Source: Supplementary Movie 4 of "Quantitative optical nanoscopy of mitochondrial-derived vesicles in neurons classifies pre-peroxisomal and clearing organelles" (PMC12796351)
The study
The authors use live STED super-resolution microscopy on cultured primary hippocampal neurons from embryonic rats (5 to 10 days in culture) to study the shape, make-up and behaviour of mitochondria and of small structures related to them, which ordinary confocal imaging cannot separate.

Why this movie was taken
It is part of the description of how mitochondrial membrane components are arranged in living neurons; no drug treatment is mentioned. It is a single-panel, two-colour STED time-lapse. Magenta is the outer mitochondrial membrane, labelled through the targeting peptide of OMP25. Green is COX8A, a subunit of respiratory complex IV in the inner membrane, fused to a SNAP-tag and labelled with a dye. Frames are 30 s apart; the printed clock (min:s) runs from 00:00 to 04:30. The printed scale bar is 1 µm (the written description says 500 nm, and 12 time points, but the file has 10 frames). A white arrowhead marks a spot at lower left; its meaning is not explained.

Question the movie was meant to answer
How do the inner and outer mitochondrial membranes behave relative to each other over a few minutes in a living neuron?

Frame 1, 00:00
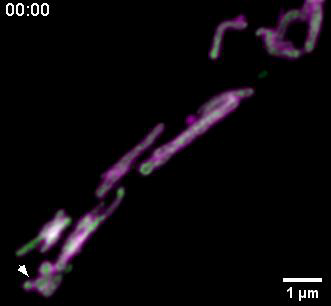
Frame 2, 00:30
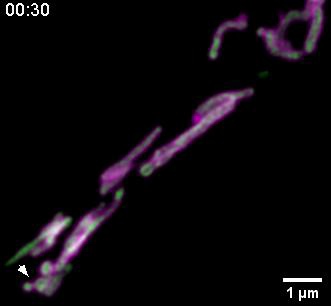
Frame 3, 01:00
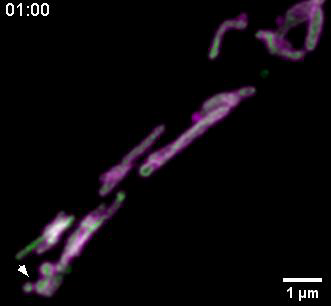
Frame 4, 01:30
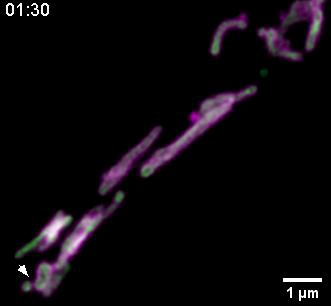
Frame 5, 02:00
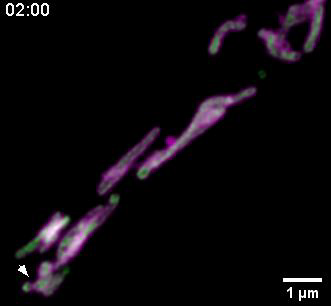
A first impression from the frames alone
A body with OMP25 but no detectable COX8A shuttles along one mitochondrion without merging. The frames show one compact body, with OMP25 at least as strong as in nearby mitochondria and no visible COX8A. It moves about 0.9 µm toward the ring-tipped end by 02:00, reverses, pauses beside the broad region near 03:30, then moves away again. It stays beside the same tube throughout. From other work, outer-membrane-only vesicles and outer-membrane domains exist, and tail-anchored proteins such as OMP25 can also reach peroxisomes or other membranes. My inference is that using the mitochondrial surface as a track or tether is the unusual part: an ordinary vesicle on a microtubule would be expected to leave within a few minutes. Its origin was not seen, and its identity across the 0.9 µm jump is inferred.

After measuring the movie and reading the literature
Outer-membrane bead moves beside one mitochondrion
In one living neuron, one small bead carrying an outer-mitochondrial-membrane label, but no detectable inner-membrane label, moves back and forth by nearly a micrometre beside one mitochondrion for four and a half minutes without visibly merging with it or leaving it.

This rests on one body in one movie; none of the five other movies shows a slider, and the tests that would decide its identity and mechanism (peroxisome, lysosome and native outer-membrane markers, labelled microtubules, faster 3D imaging) cannot be run on these files.

The bead itself is real. It is there in 10 of 10 frames beside the longest mitochondrion. Its magenta exceeds the tube's mean, while its green (COX8A) is at most 5% of its magenta, against 66-73% in the tube; the green view shows nothing at its place. Because the displayed background is exactly zero, and the Methods allow deconvolution, the right wording is 'no detectable COX8A'.

The motion is also as described. The bead rests for 90 s, is 0.87 µm further towards the ring tip at 02:00, comes most of the way back by 03:00-03:30, and goes out again. Drift explains at most about 0.06 µm. Steady brightness and size suggest one particle, though 30 s sampling cannot prove it.

That the mitochondrion's surface is the track or tether is only partly supported. With a fit independent of green, the bead's lateral position follows the tube's edge at r = 0.68 (shuffle p = 0.016); a second method gives 0.93. My tighter first estimate was biased by a mask and is not relied on. Yet the path is straight within 25 nm SD, as a parallel microtubule would give, and a narrow neurite would hold both organelles together. The claim that a vesicle on a microtubule should have left within minutes is weak: in hippocampal dendrites 59% of peroxisomes make only very short oscillating movements.

The identity is open. The paper finds 158 of 262 small structures OXPHOS-negative, but only 31 of 60 OXPHOS-negative ones PEX14-positive, and this bead, at 218-276 nm, is larger than its mean pre-peroxisome (140 nm) or PMP70-positive structure (177 nm). These numbers speak against a confident peroxisome label.

Bodies resting beside mitochondria for minutes appear in three of five other movies, so lasting proximity is common; sliding was not seen there.

The source says this movie contains outer-membrane-only vesicles, but no passage read, nor Supplementary Fig. 4, plots this path; main figures were read by legend only. The nearest papers opened are the source, neuronal peroxisome motility and DRP1 scanning. What is left as new is one measured trajectory. Ordinary short bidirectional movement in a crowded neurite is likeliest (about 0.65); a tethered slider is possible (about 0.2), and a tethered outer-membrane-only vesicle less so (0.12).

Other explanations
(1) Tether to, or sliding on, the mitochondrial surface, about 0.2. For: co-following of the edge; MSD 0.131 µm² at 30 s gives about 0.002 µm²/s in one dimension (my calculation), near the 0.003 µm²/s of DRP1 oligomers on mitochondria, although those are protein assemblies. Against: one body, no tether or filament label, 0 of 5 other movies; the MSD is not linear (0.131, 0.249, 0.272, 0.197, 0.160, 0.348, 0.451 µm² for lags 1-7), so no diffusion model is established; a confining neurite gives the same co-following. (2) Outer-membrane bud or domain still joined to the tube, about 0.1. For: it never visibly separates; OMM-derived domains are described (abstract). Against: 0.9 µm excursions with no visible moving neck; a neck below resolution is not excluded. (3) Different particles passing through focus, about 0.03: steady brightness and size, always exactly one. (4) Channel or display artefact, about 0.02: channels overlap on the tubes and the body moves independently; hidden faint green remains possible.

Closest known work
Nearest, opened: PMC12796351 (source), OMM-only/OXPHOS-negative structures beside mitochondria; same class of body and this very movie, but no trajectory. PMC6307868 (opened, passages): hippocampal peroxisomes, 59% very short (1-5 µm) oscillating movements, often near mitochondria after ACBD5 expression; same motion class and cell type, but confocal, no OMP25, no sliding along one mitochondrion. PMC13364638 (opened, passages): DRP1 oligomers diffuse along the mitochondrial surface; similar geometry, but a protein assembly. PMC4713473 (opened by keyword; abstract read): Arabidopsis outer-membrane vesicles lacking matrix marker; no shuttling in the passages returned. Abstract only: PMC5888202 (MIRO1 and microtubule-dependent peroxisome motility), PMC5670236 (long-term super-resolution of lysosome-mitochondrion interactions), PMC13278180 (MDCs from the outer membrane). Left as new: only the measured back-and-forth path of one COX8A-poor OMP25 body beside one mitochondrion.

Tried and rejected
Drift or tube movement as the cause: at most about 0.06 µm against a 0.87 µm jump. Channel misregistration: tubes overlap. The tight gap of 98 ± 10 nm with shuffle p about 0 was biased by the green mask; redone without it, the correlation weakens to r 0.68-0.93 and the gap SD rises to 12-26 nm, so the tight value is not relied on. The shuffle also pairs frames with different tube shapes, so it shows co-following, not a bond. Simple diffusion: MSD not linear. Other movies: Movie 1, ring body resting on a mitochondrion for 17 min, possibly continuous with it; Movie 2, a faint spot staying near a tip while another roams (the automatic segmentation in a check lost or joined objects and is not used); Movie 5, a small body parallel to a mitochondrion for 3 min; Movies 3 and 6, no comparable slider in the frames viewed.

